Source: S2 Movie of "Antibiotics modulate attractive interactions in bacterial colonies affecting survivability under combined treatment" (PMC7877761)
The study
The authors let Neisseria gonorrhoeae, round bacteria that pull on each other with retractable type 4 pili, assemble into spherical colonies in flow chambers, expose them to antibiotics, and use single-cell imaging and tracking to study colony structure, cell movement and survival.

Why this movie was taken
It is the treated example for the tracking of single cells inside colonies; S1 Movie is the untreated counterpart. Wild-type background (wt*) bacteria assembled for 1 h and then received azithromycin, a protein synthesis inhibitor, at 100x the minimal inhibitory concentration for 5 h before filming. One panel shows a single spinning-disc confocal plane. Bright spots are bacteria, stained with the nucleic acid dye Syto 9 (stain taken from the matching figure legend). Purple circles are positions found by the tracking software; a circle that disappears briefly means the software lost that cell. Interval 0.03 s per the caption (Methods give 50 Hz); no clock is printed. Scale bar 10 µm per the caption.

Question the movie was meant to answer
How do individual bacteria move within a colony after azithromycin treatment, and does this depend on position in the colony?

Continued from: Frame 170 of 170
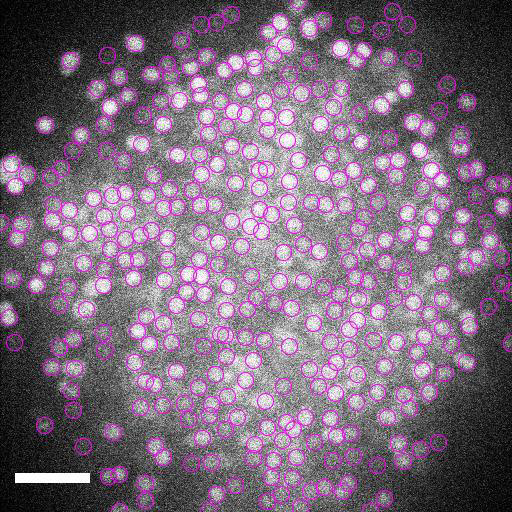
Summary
*Neisseria gonorrhoeae* cocci hold a colony together by binding each other's type 4 pili. Retraction normally pulls on these bonds, and their turnover lets cells trade places. After 5 h of azithromycin, which blocks protein synthesis, the colony is still cohesive at the start and end of this 3.4–5.1 s film (Methods or caption frame rate). Central cocci jiggle by about 0.3 µm in 0.2–0.3 s and mostly keep their neighbours, but they are not locked in place: their median distance from the start grows to about 1 µm by frames 64–79, then falls to 0.65 µm at the end.

Much of that is shared. The colony turns clockwise by about 0.9 µm at its rim by frames 35–40, returns almost fully by frame 71, and sways sideways by almost 1 µm and partly back; later twists are too small to interpret firmly. Once whole-body motion is removed, core cells still roam about 0.5 µm and rim cells nearly 1 µm. Some neighbours inside the colony drift from about 2 to 3–4 µm apart, and rim cells swing and tilt through focus. The colony thus looks loosely bonded: it partly springs back, yet it also rearranges locally. No cell clearly detaches or divides.

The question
Most cells rattle and sway among the same neighbours, and mobility does depend on position. Over 0.2–0.3 s, rim cells move about 0.4–0.55 µm (median) against about 0.3 µm in the core, and some rim cells move 1–2 µm (frames 64, 71, 118, 127 and 163). Much of this difference is shared shift, turning and shear; relative to close neighbours, core and rim cells differ less. The core also moves as a group in some intervals (frames 127 and 163), and tilting makes planar tracks misreport rim motion (frame 127).

In the untreated S1 movie, core cells stay within about 0.2 µm of their starting points throughout and rim cells within about 0.6 µm (medians), and no tracked neighbours were found to part. The treated colony is therefore several times more mobile. This compares one movie of each kind, but a later paper states that azithromycin strongly enhances colony fluidity, and it found fewer new pili under lower-dose treatment (PMC8914258). The movie cannot separate pilus retraction from thermal motion or flow, or show which cells are alive.

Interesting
1. The whole colony turns and sways, then comes back within about 2 s. Pilus bonds could store and return elastic strain, or flow could rock a softened colony. I am sure of the first turn and its return, less sure of the cause. Stopping flow, mapping displacement correlations and comparing retraction-deficient *pilT* colonies would separate flow, passive elasticity and active pulling.

2. An isolated left-rim coccus moves inward at roughly 7–10 µm/s, then reverses (frames 118–127), faster than the 1–2 µm/s known for pilus retraction (PMC3691265). It could be recoiling or swinging on a long tether, although thermal motion or flow could contribute. My confidence is moderate because the frame interval is uncertain. Labelled pili, verified timing and fast volumetric imaging would test this.

3. Some rim pairs hinge or tilt without separating (frames 49, 99 and 118), a group of four moves together (frames 141–170), and an upper-right coccus closes on a neighbour (frames 58–71) and stays beside it for about 90 frames. These could be undivided diplococci or locally stronger pilus clusters. I am confident that they stay together, but not why. Membrane and pilus labels, 3D tracking and cutting single contacts with a laser would distinguish these.

